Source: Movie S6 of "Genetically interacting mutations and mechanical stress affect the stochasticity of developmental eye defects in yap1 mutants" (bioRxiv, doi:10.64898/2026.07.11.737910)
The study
The authors use live confocal imaging of zebrafish embryos to follow formation of the eye in yap1 nl13 mutants. Yap1 is a regulator that responds to tissue tension. Earlier work linked yap1 mutation to coloboma (an eye left open at the choroid fissure), seen in some eyes and not others. The choroid fissure is a transient opening on the ventral side of the optic cup, bordered by a nasal and a temporal lip.

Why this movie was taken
It belongs to a set comparing wild-type and mutant eyes, filmed within 30-56 hours post-fertilisation. This one is most likely a yap1 nl13/nl13 mutant; the file itself does not state the genotype. Single panel, lateral view. Green: E1-bhlhe40:GFP, marking retinal pigment epithelium (RPE) cells. Grey: HRAS-RFP, marking cell membranes. The clock runs from 0 to 17 h 40 min over 54 frames, about 20 min apart. Scale bar 20 µm.

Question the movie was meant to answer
How do the RPE and the tissue around the choroid fissure behave over this period in a mutant eye?

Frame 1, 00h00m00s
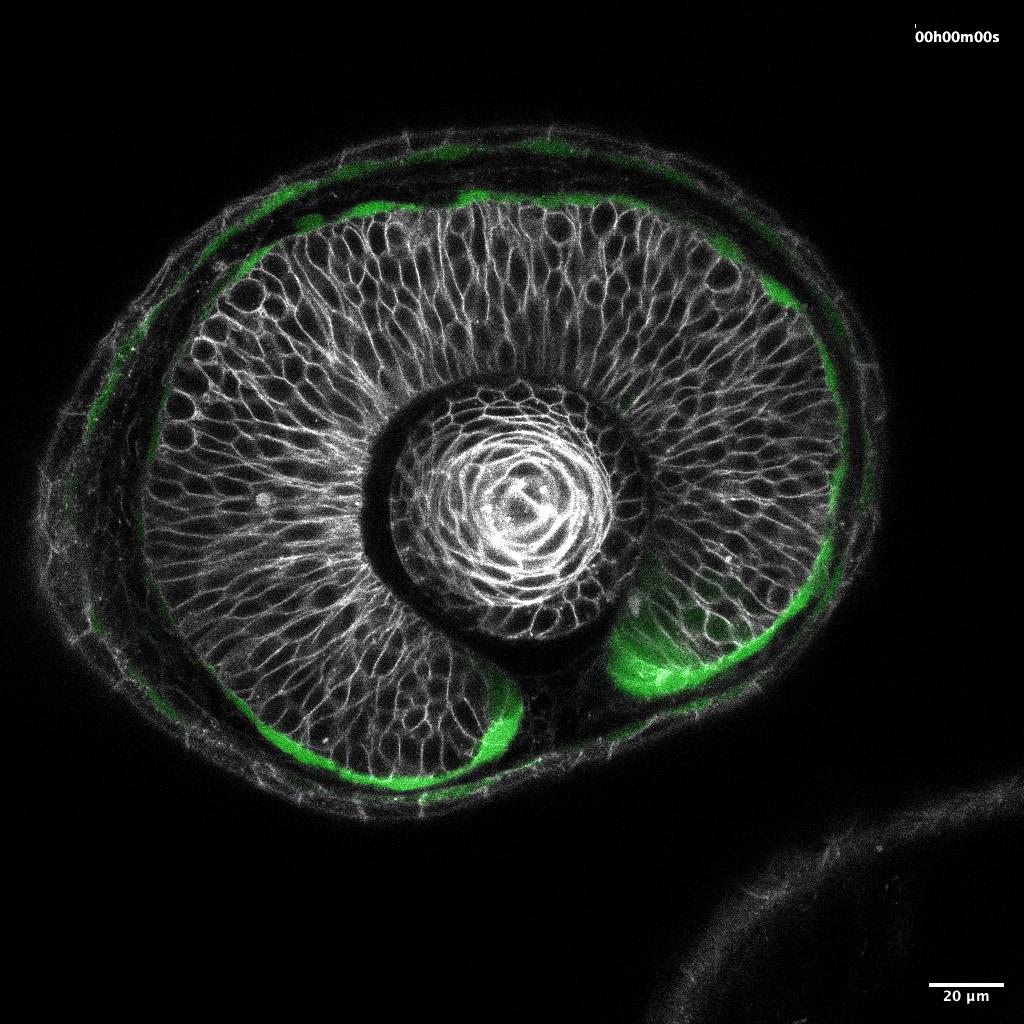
The optic cup here has its three main parts in place, but its choroid fissure is still wide open. HRAS-RFP outlines the neural retina as a pseudostratified epithelium of elongated cells around the lens. Rounded cells at the outer, apical surface are probably in or near mitosis, so the retina still appears to be proliferating. The lens already has concentric fibre cells beneath an epithelial layer.

In wild-type zebrafish, RPE cells flatten and spread around the retina from the dorsal side, and the fissure lips come together, lose their basement membrane and fuse, starting at about 35 hpf (PMC7215994). Yap1 promotes RPE fate (PMC4582179) and responds to tension, so its loss could disturb RPE coverage, lip movement or both. The movie tests how these go wrong.

At this stage, the bhlhe40 reporter marks a thin RPE sheet that is faint and uneven in places, but strong ventrally. It is also strong around both lips, where identity is less certain: this reporter also lights the ciliary marginal zone once the cup has formed (PMC8530511). One lip is a thick wedge whose signal grades into elongated retina-like cells, so these may be marginal-zone cells or cells still rounding the rim rather than RPE. About 25 µm separates the lips, and faint membranes between them probably belong to periocular mesenchyme or hyaloid vessel cells. GFP in the outer covering tissue is not RPE; some neural crest cells around the eye carry it. An open fissure is normal early on, so this is not yet coloboma.

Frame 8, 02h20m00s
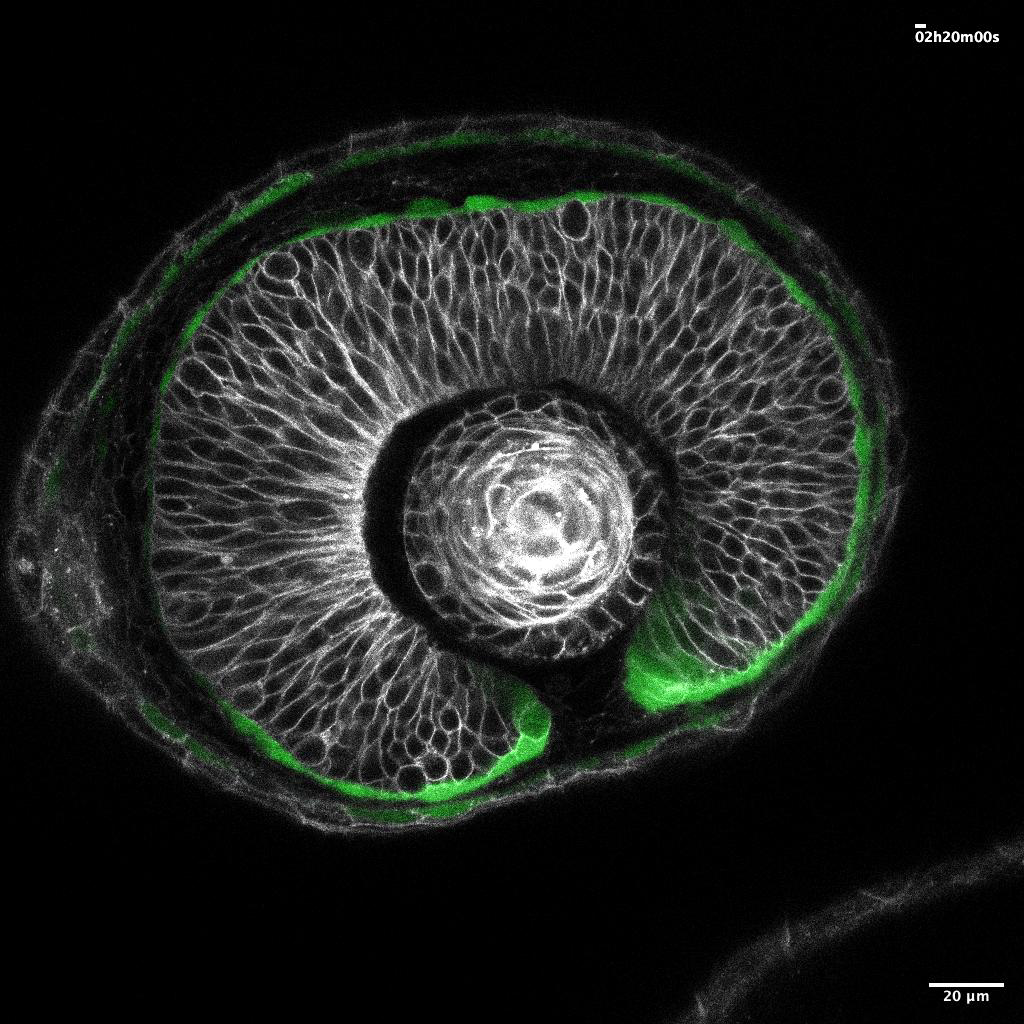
The fissure lips have come only slightly closer, and the margins are still far from contact. Most of their apparent travel is shared with the lens and the whole eye, and the gap shrinks by just a few micrometres, which a small focus shift could also produce. No bridge of cells crosses it.

The dorsal RPE now forms a more continuous bhlhe40:GFP sheet where it was broken before. RPE cells flattening and spreading, rising reporter expression or a slightly different plane could each explain this. The sheet is still thin and faint along one flank of the retina.

At the tip of the thinner lip, a GFP-positive cell has become round by the end of the interval, perhaps preparing to divide. Behind it, clusters of round retinal cells appear and change at the apical surface, which supports continued proliferation. In the thicker lip, reporter signal still grades into elongated cells, so no sharp RPE–retina boundary has formed there.

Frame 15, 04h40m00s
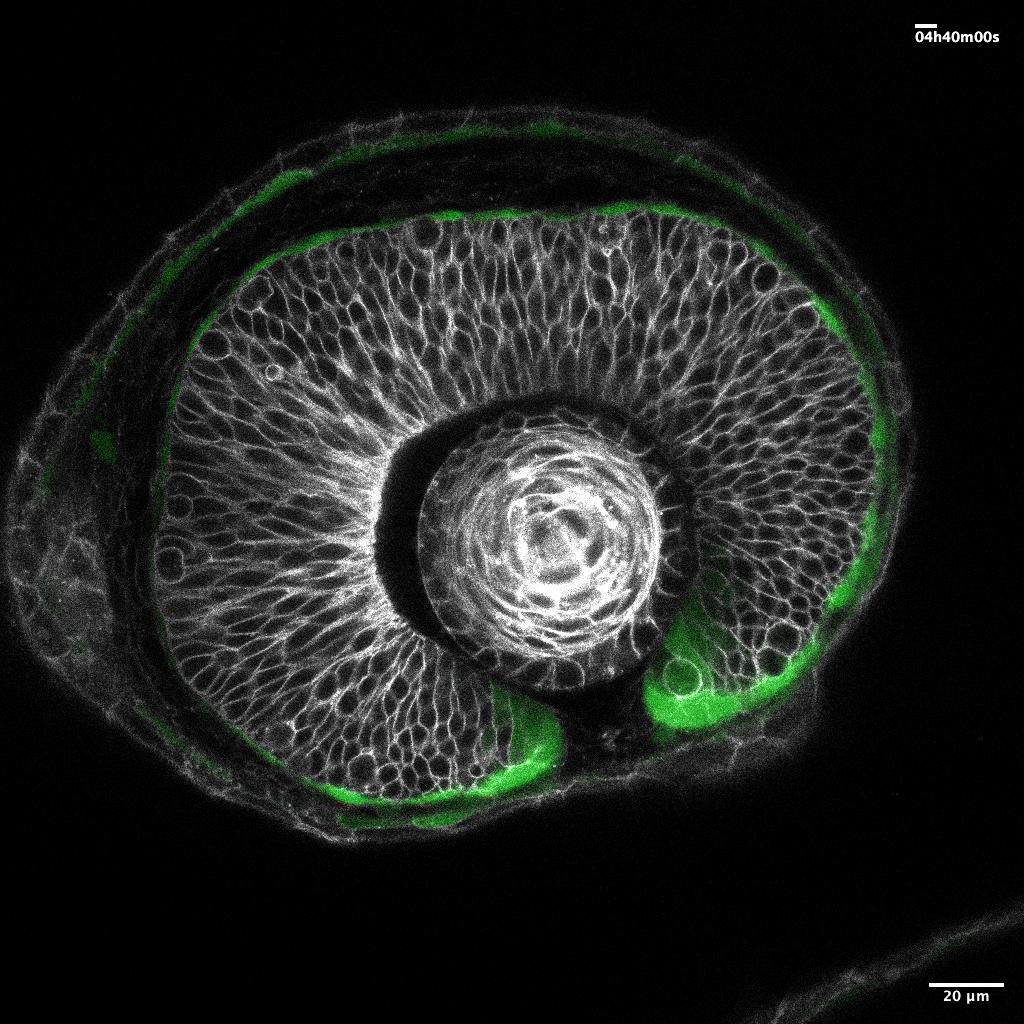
The fissure lips are being remodelled but are not closing. The gap widens to about 26 µm near 03h40 and returns to 23–24 µm, with no sustained approach, so the slight narrowing noted earlier was probably drift or focus. A few membrane-labelled fragments lie between the lips, perhaps mesenchymal or vascular cells, but no tissue bridges the gap.

The thinner lip has become broader and more like its partner. Rounded cells, including a GFP-positive one, appear near its tip and are then replaced by elongated, reporter-positive cells reaching toward the lens. Cells moving around the rim, division or newly visible reporter could each build this wedge. The thicker lip shows round cells at 03h40 and now holds a large, round, GFP-positive one, probably entering mitosis, which suggests that the rim is still proliferative.

Dorsally, RPE bulges have flattened into a thinner sheet, consistent with cell spreading. The bright ventral RPE beside the thinner lip, however, shortens toward that lip and dims farther along the flank. RPE cells may be thinning or moving toward the rim there, although a shifted plane could look similar.

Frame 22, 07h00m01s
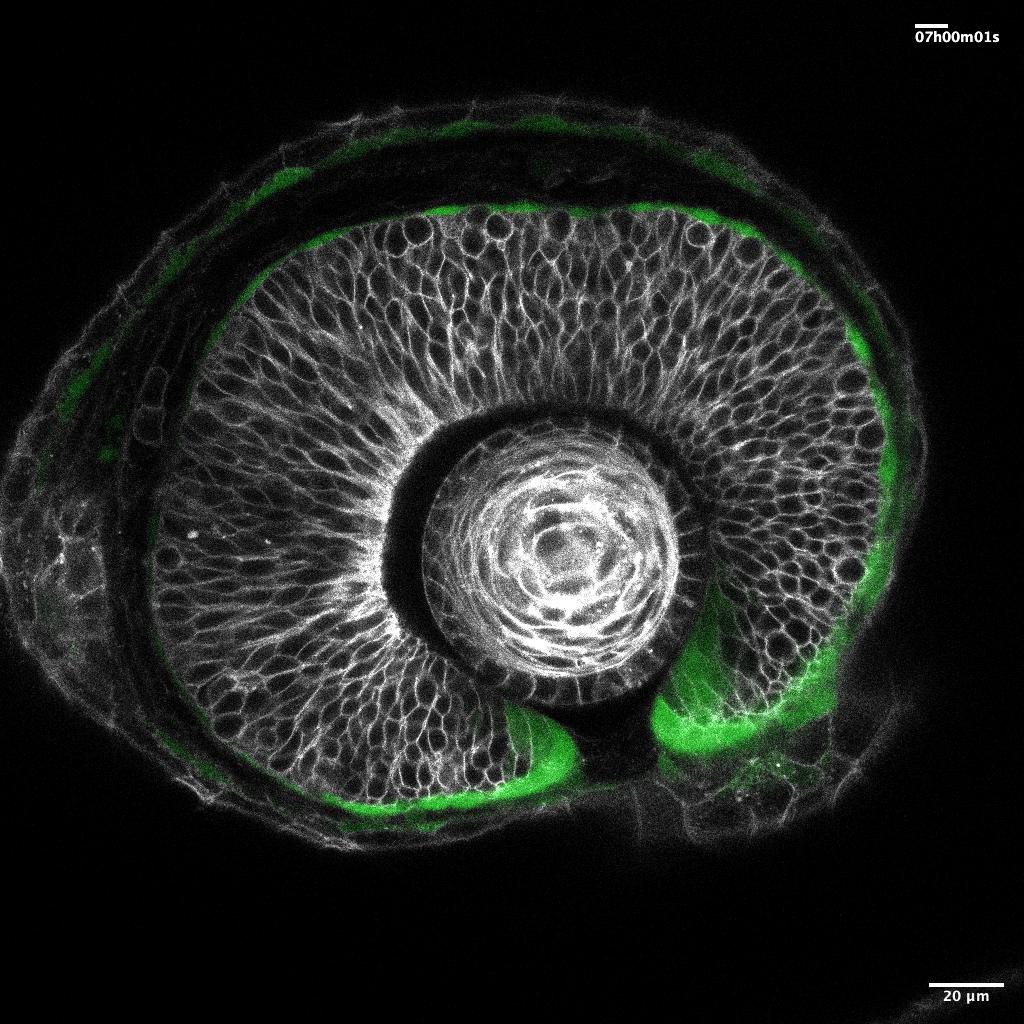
The rim of the fissure keeps proliferating and reorganising, but its lips still do not converge. The gap stays near 20–23 µm, and the small narrowing at the end is within the fluctuation between time points. No tissue bridges it, and the fragments seen between the lips earlier are gone.

In the thicker lip, the rounded bhlhe40:GFP cell loses its round shape within about 40 min. By 06h00 two round, reporter-positive cells sit side by side there, then give way to elongated cells. That supports mitosis at the rim, although the pair cannot be traced to the earlier cell. Both lips are now wedges of elongated cells, with signal fading toward the retina, so cells are probably still rounding the rim or settling their fate.

Behind the thicker lip, the RPE looks broader and more diffuse. Large polygonal cells with faint speckled GFP come into view outside it, probably surface or periocular tissue. Ventral tissue may be expanding, or the plane may cut it more obliquely. The RPE on the opposite flank remains barely detectable.

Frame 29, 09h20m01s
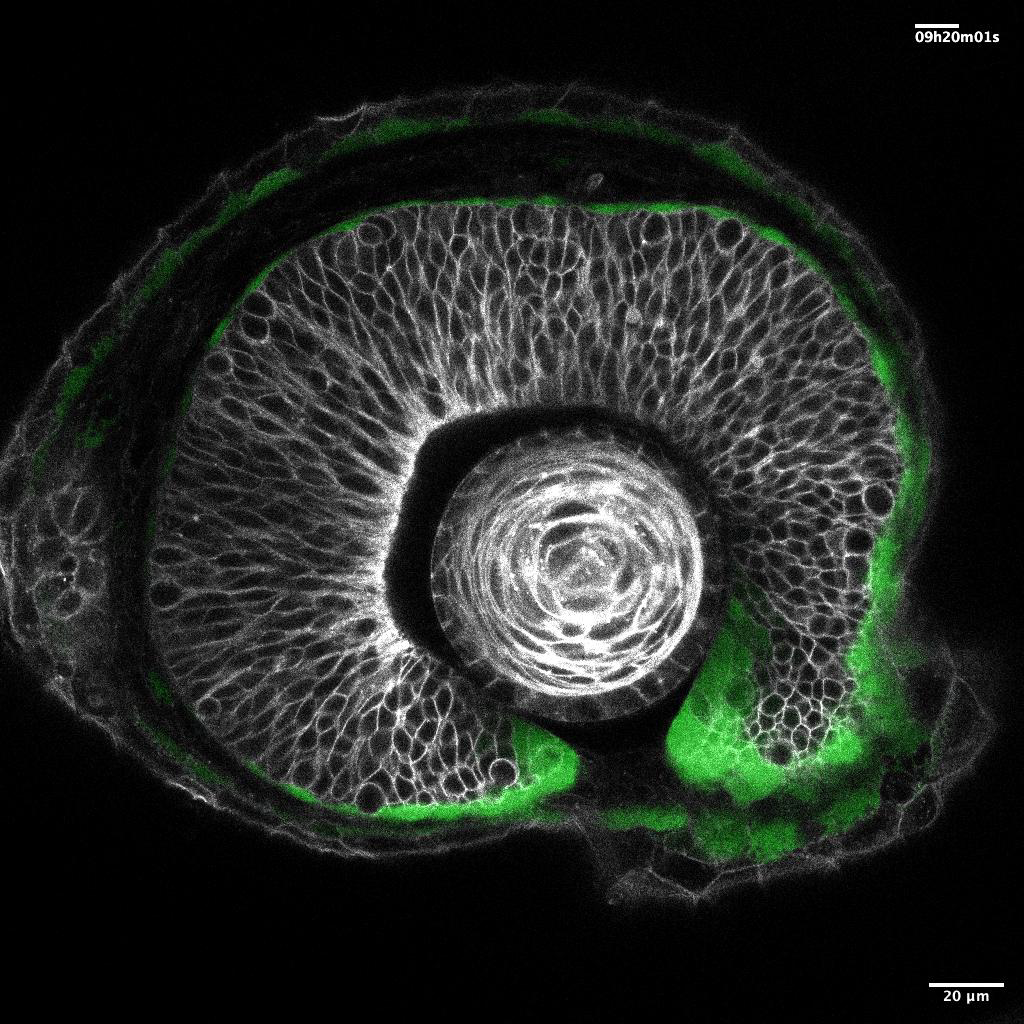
The fissure lips still fail to approach each other. The gap stays near 20–21 µm and reads about 23 µm at the end, within its earlier fluctuation, so this is a stall rather than clear retraction.

The larger change lies behind and outside the thicker lip, which begins to extend ventrally: after about 08h00 its reporter-positive edge reaches some 7 µm farther from the lens. There, bhlhe40:GFP spreads from a compact sheet into a broad, diffuse mass. Retinal cells beside it now appear as small polygons rather than elongated profiles, so the plane probably cuts this lip more obliquely. RPE cells may also be accumulating or flattening there, but one plane cannot separate these.

GFP-positive patches also strengthen in the outer tissue and extend beneath the fissure mouth. A dark strip partly separates them from the lip, and they resemble the non-RPE signal in the eye's covering, so they should not be read as RPE closing the gap.

Round cells continue to appear at both rims, including a GFP-positive one at the thinner lip, consistent with continuing division. Dorsally, the RPE remains a thin sheet.

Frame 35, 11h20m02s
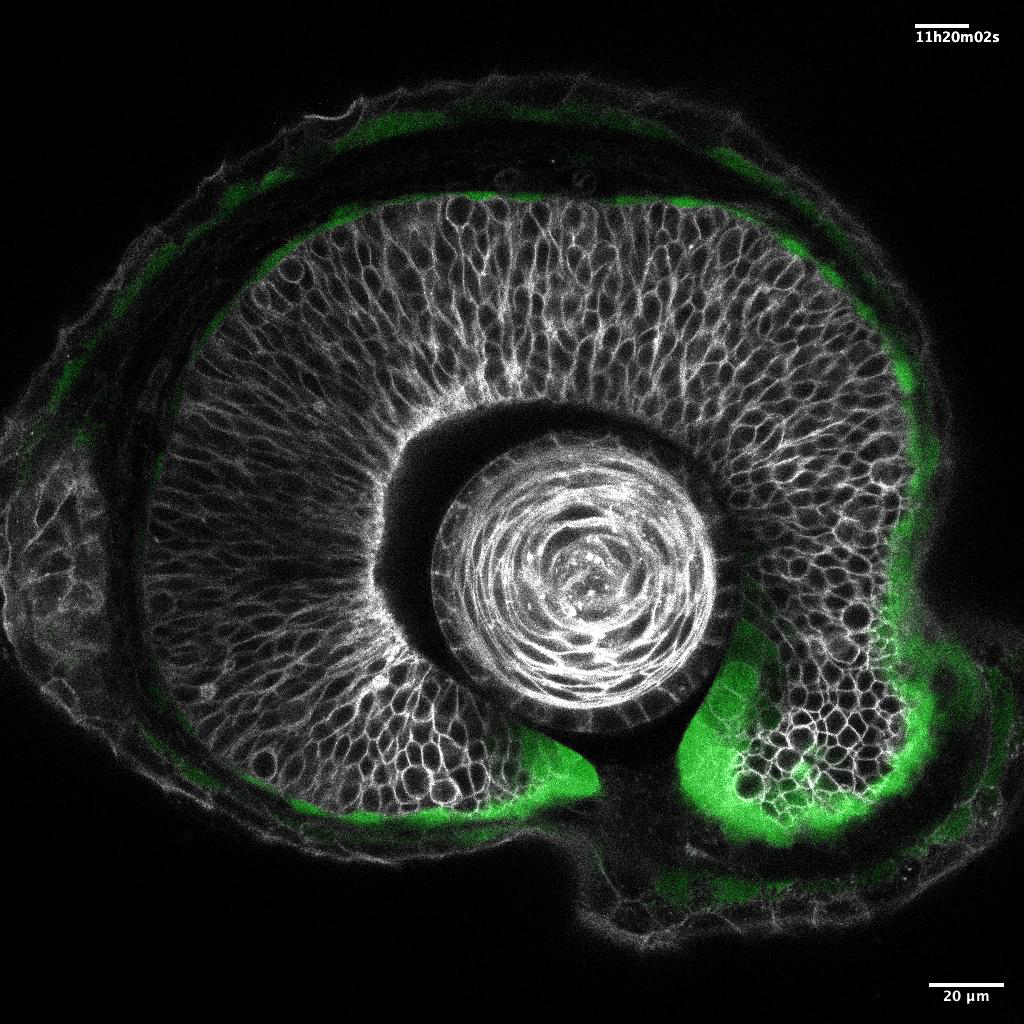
The thicker lip is growing or sliding ventrally, alongside the fissure rather than across it. Its retinal tip reaches roughly 8–10 µm farther from the lens and holds more polygonal cells, including large round ones at its edge that are probably dividing. Some of this expansion could come from a changing plane through a curved lip. The lips remain about 20–23 µm apart with no bridge, so the stall continues.

The diffuse bhlhe40:GFP mass outside this lip has resolved into a continuous, cup-shaped band around the retinal tip, separated by a widening dark space from outer GFP-positive tissue, which fades. This favours the earlier breadth being an oblique cut or overlapping outer tissue over lasting RPE accumulation. A small GFP patch among the retinal polygons appears only at the end, perhaps RPE grazed by the plane.

The thinner lip tapers toward its partner without advancing enough to meet it. Reporter-positive cells thus wrap both rims, so no bare retina faces the fissure in this plane. Whether those at the margins are RPE is open, because the reporter also marks ciliary marginal zone, and cells there may lack a finished RPE identity.

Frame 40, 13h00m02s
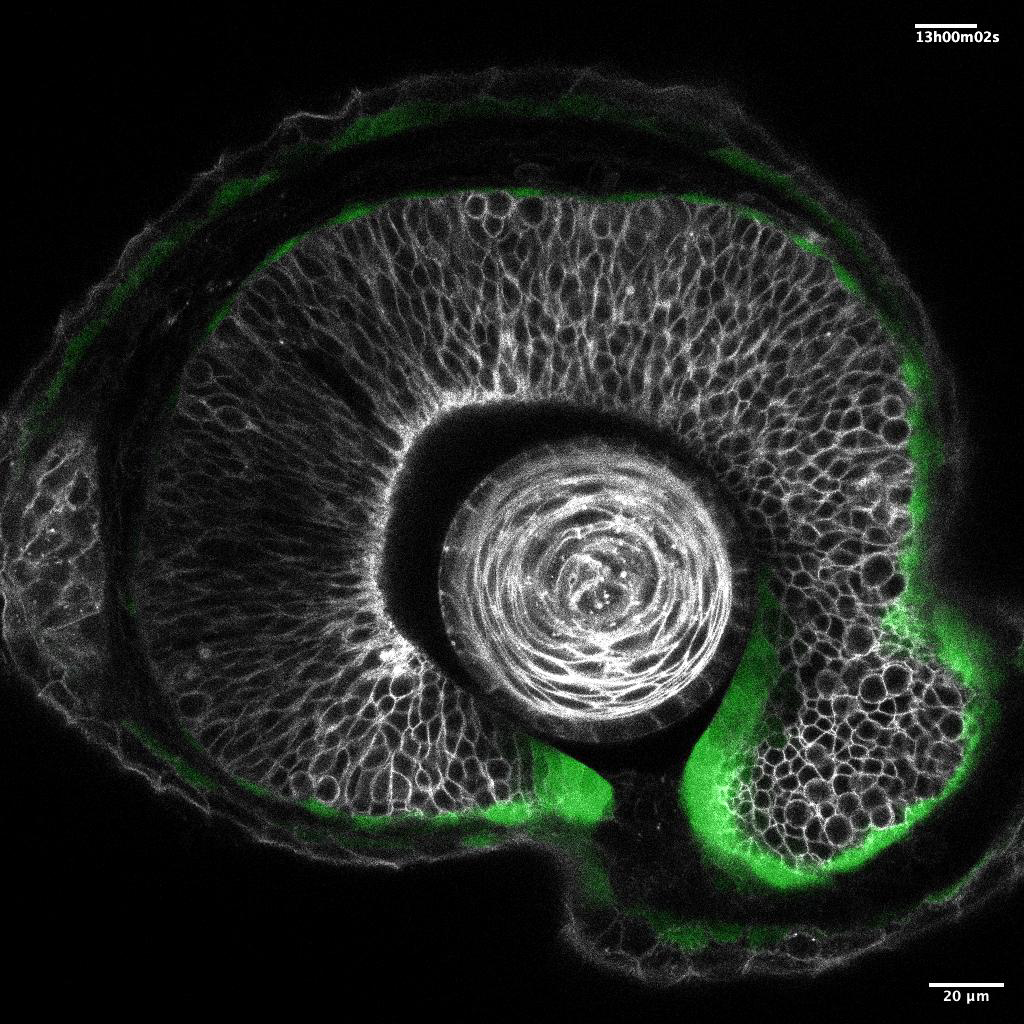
The retina behind the thicker lip keeps expanding, but mainly outward and ventrally, so most of the tissue gain lies away from the fissure. Its lobe bulges roughly 10 µm farther out, leaving a notch where it joins the rest of the retina, and large round cells gather along its outer, apical edge. Proliferation could contribute, but a plane moving through a curved lip would also enlarge the lobe. The RPE stays continuous around it while its outer band thins, consistent with cells flattening or being stretched over a growing surface. The GFP patch among the retinal polygons is gone within 20 min, which fits RPE grazed by the plane.

The lips edge closer, from about 20 to 17–18 µm, in small, mostly same-direction steps. This is the narrowest gap so far, though only slightly beyond earlier fluctuation, and no tissue bridges it. In the thinner lip, a GFP-positive cell rounds up at 12h00 and is gone by 12h20, probably a division, and the tip becomes blunter.

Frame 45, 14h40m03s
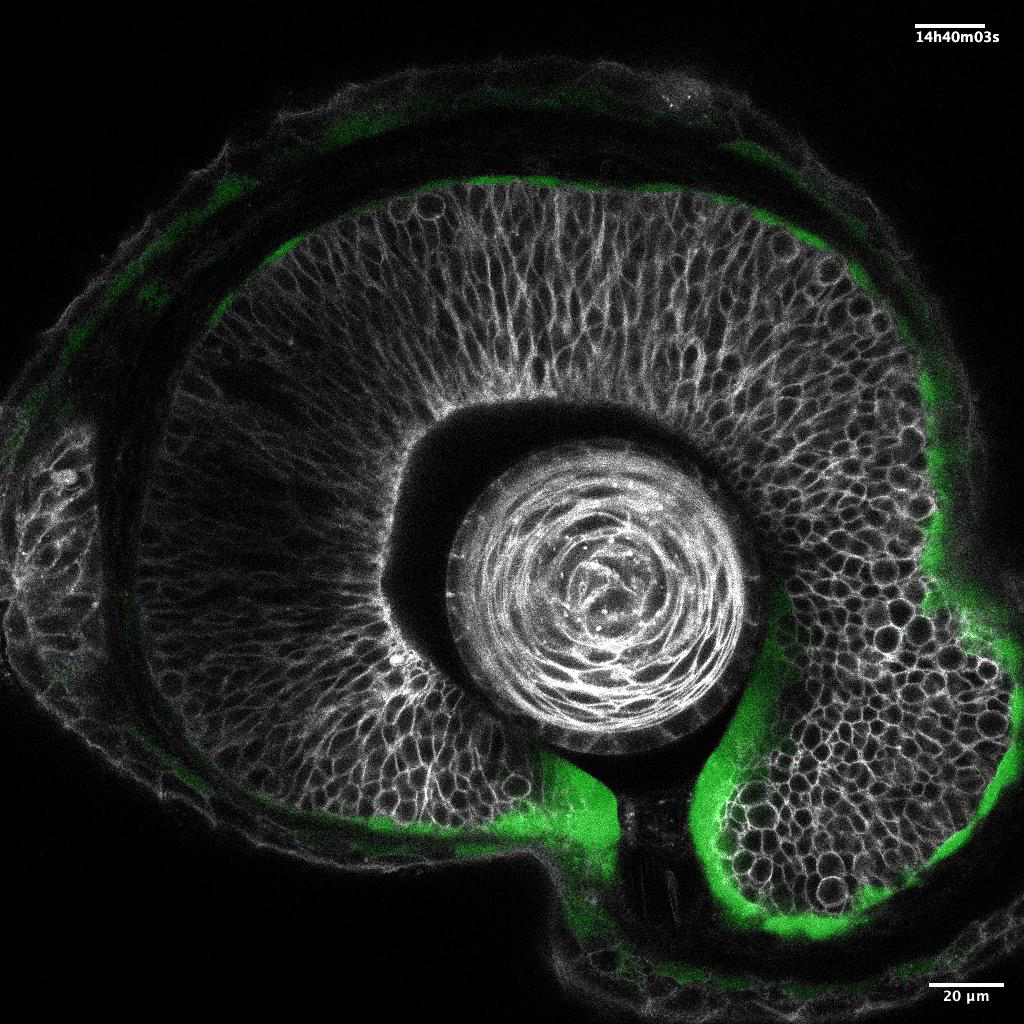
The thicker lip keeps extending ventrally, alongside the fissure, while closure stalls again. Relative to the lens, its reporter-covered tip advances about 10 µm, yet the lips stay roughly 17–19 µm apart, so the slight approach of the previous interval has held but not progressed.

The notch between this lobe and the rest of the retina becomes shallower. The bhlhe40:GFP fold that dipped into it shrinks outward, and retinal cells occupy its place, some of them large and round. Retinal growth could be pushing the fold out, although a plane moving past a crease would look similar. The RPE flanking the lobe thins into a beaded but nearly unbroken sheet, consistent with continued stretching. Large round cells also appear beside its fissure-facing, reporter-positive layer, suggesting divisions near the rim.

Reporter signal now runs from the base of the thinner lip toward the outer covering, where a round GFP-positive profile came and went; overlapping covering tissue is as likely as RPE spreading outward. From 13h40, fine membrane-labelled lines run along the fissure channel, parallel to the lips, perhaps flattened mesenchymal or hyaloid vessel cells, but no epithelium joins the two sides.

